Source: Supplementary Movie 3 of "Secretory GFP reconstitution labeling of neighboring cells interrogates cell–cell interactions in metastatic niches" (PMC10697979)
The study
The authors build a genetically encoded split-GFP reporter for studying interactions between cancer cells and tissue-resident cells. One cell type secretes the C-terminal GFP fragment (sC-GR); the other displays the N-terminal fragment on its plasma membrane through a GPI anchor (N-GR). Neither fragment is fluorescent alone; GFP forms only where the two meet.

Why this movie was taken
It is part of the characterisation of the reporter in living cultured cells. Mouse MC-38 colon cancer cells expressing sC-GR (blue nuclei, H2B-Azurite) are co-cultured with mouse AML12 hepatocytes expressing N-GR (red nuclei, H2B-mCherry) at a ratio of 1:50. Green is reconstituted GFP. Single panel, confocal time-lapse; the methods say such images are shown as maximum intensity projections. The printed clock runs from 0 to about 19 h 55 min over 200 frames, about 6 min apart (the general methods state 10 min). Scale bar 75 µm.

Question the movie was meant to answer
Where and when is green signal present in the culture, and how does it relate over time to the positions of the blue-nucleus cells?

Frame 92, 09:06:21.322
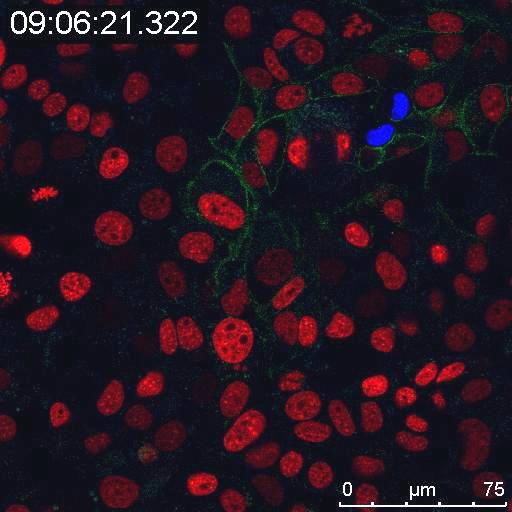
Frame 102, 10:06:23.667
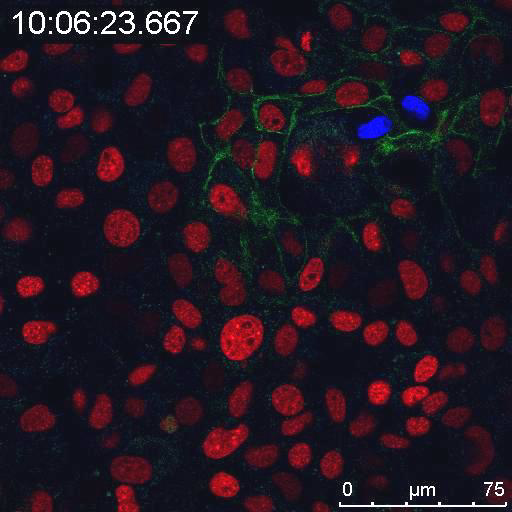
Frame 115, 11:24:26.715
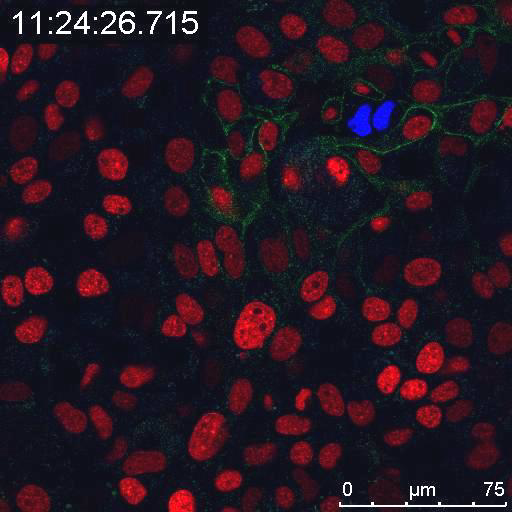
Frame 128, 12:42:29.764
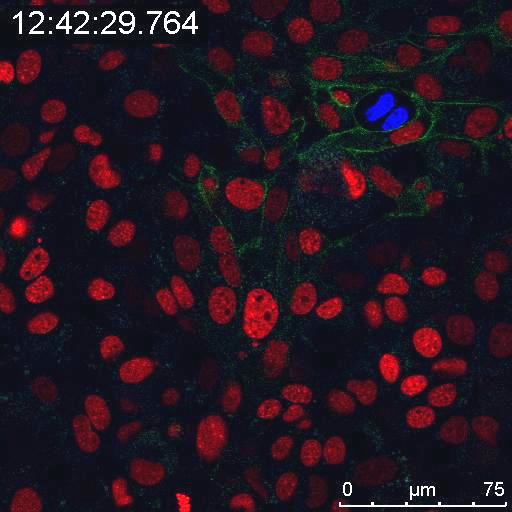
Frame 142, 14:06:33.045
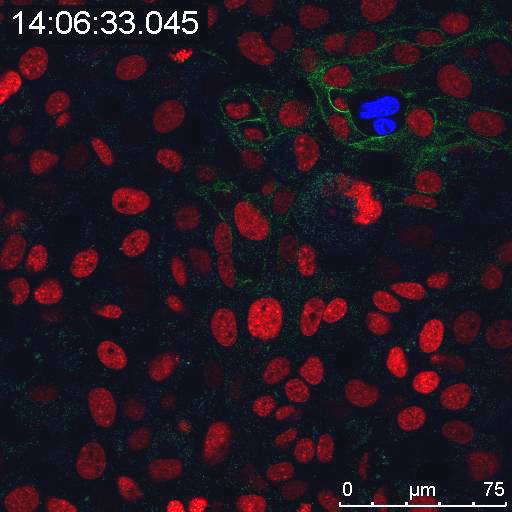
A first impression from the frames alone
A strongly labelled hepatocyte seems to leave the imaged layer hours after the cancer cell beside it did. Seen: this nucleus is ringed by GFP from about 5:48 and is still sharp and bright at about 10:06. It softens and shrinks around 10:48 to 11:24, becomes a faint reddish haze inside a GFP patch by 11:54, and has no clear counterpart by 12:30. No condensation or plate is seen in the sampled frames. My notes attributed the fading of label here to membrane remodelling or turnover. Inference: part of the fading may instead be a labelled cell rounding up, being extruded, dying or sliding out of depth. The first MC-38 nucleus also shrank and vanished here at 6:54, so the site may be a local extrusion or crowding spot, or exposed hepatocytes may be at a disadvantage.

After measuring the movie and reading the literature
A labelled hepatocyte sinks out of view
One green-ringed liver cell gradually leaves the imaged layer about five hours after the cancer cell beside it vanished, so the green disappears there partly because the cell itself goes, but with the few events available labelled liver cells do not leave detectably more often than unlabelled ones.

What cannot be tested here comes first: there are no z-planes, no death marker and no culture without cancer cells, so extrusion, death and a causal role of the cancer cell remain open. The one test of disadvantage that could be run found no significant effect.

A hepatocyte with a large nucleus lay beside the first cancer cell and was outlined by reconstituted GFP. The reader thought it left the imaged layer between about 10 and 12.5 h. In substance this is right, for this one cell. Its nuclear profile begins to shrink near 9:20, falls from about 1,100 to 240 px by 11:18 and is nearly nil at 12:00-12:06, while neighbours stay sharp and the field is steady. The reader missed a return: from 12:12 to 12:48 a small round nucleus sits in the same GFP loop, then fades as the loop tightens to a dot. I infer it is the tip of the same nucleus; another cell is possible.

Did label fade first? A fixed 28-px disk shows green concentrating at the cell (5 to 14 units, f91 to f111), then falling to 5.5 by f136. A wider disk was flat, then fell over the same exit period. Loss of green here therefore coincides with the cell leaving; reporter decay may contribute.

Are exposed cells at a disadvantage? Of 30 automatic fade-outs I judged 24 real. By label threshold, 2, 5 or 8 were in green areas, giving rate ratios from about 1.0 to 1.5, none significant, with intervals spanning roughly 0.1 to 4. The lean at loose thresholds goes against a flat 'no difference'; a modest excess is neither shown nor excluded. Local density when the cell left was no higher than at 6 h, so crowding is a plausible but untested cause. Live extrusion from crowded epithelia is well described, and mixed liver-cancer organoids gave no evidence of increased wild-type extrusion.

For the source: Supplementary Fig. 8a arrows this cell at 8 and 12 h to illustrate label loss. At 12 h it is already haze, and at 16 h the arrowheads sit by other nuclei, one traced to a separate cell. The paper's conclusion stands: that second cell stayed in view and dimmed, unevenly, from about 7-8 to 3.5 units, and decay was measured by flow cytometry in fibroblasts. Fibroblast movies offer no matched test.

Verdict: observation confirmed with a correction; departure of the cell contributes to label loss at this site; cause untested. It is a small caution about one figure, not a new phenomenon.

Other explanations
1. Live extrusion or delamination, about 35% (a subset of the best explanation): for, loop closure and small round final nucleus; against, no z-stack and local crowding at that time was not exceptional. 2. Apoptosis, about 12%: for, final profile is small and slightly brighter (202 against about 185); against, no fragmentation, and a grazing section would look the same. 3. The f123-129 round nucleus is a different cell, about 25%: for, nuclear signal was almost nil at f121-122; against, same GFP loop and both daughters of the adjacent mitosis are accounted for. Departure from the layer holds either way. 4. Sideways movement, cover by a neighbour, or division, under 5%: the large nucleus coming in from the right is marked continuously as a separate cell in 21 sampled frames f81-161. 5. Field-wide focus change or bleaching, under 2%. 6. Harm from cancer-cell exposure: no significant excess, low power.

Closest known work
PMC12571905 (opened, passages), nearest for the event: crowded MDCK cells shrink and are extruded alive; same, a single cell leaving a crowded layer; differs, volume and mechanism measured, no cancer cells. PMC11068562 (opened, passages), nearest for the setting: intestinal cancer cells compact liver progenitors and eliminate hepatocyte-like cells, but mixed-organoid movies gave no evidence of increased apoptosis or extrusion of wild-type cells; differs, organoids and population level. PMC10697979 (opened): source. PMC4337653, PMC7619646, PMC8860846: abstracts only. What is left as new is small: one arrowed example cell in Supplementary Fig. 8a leaves the imaged layer, so it is not a clean example of label decay.

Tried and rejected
Division of the target (no plate seen). Replacement by the neighbouring large nucleus (separate track). Field-wide focus or bleaching. Significant excess exit of labelled cells (p 0.49-1.0 at five thresholds; a check: p 0.35-1.0 at three). My own first claim that local green 'rose' from a nuclear-ring measure: narrowed after fixed-disk tests. First automatic tracking lost the target at f77 and was replaced by key-framed measurement. Shared extrusion site with the first cancer cell: its nucleus shrinks, looks textured at f67, clumped at f68, is gone by f70, with a faint blue patch at f80; mitotic rounding, death or depth is undecided, so a shared site is not shown.

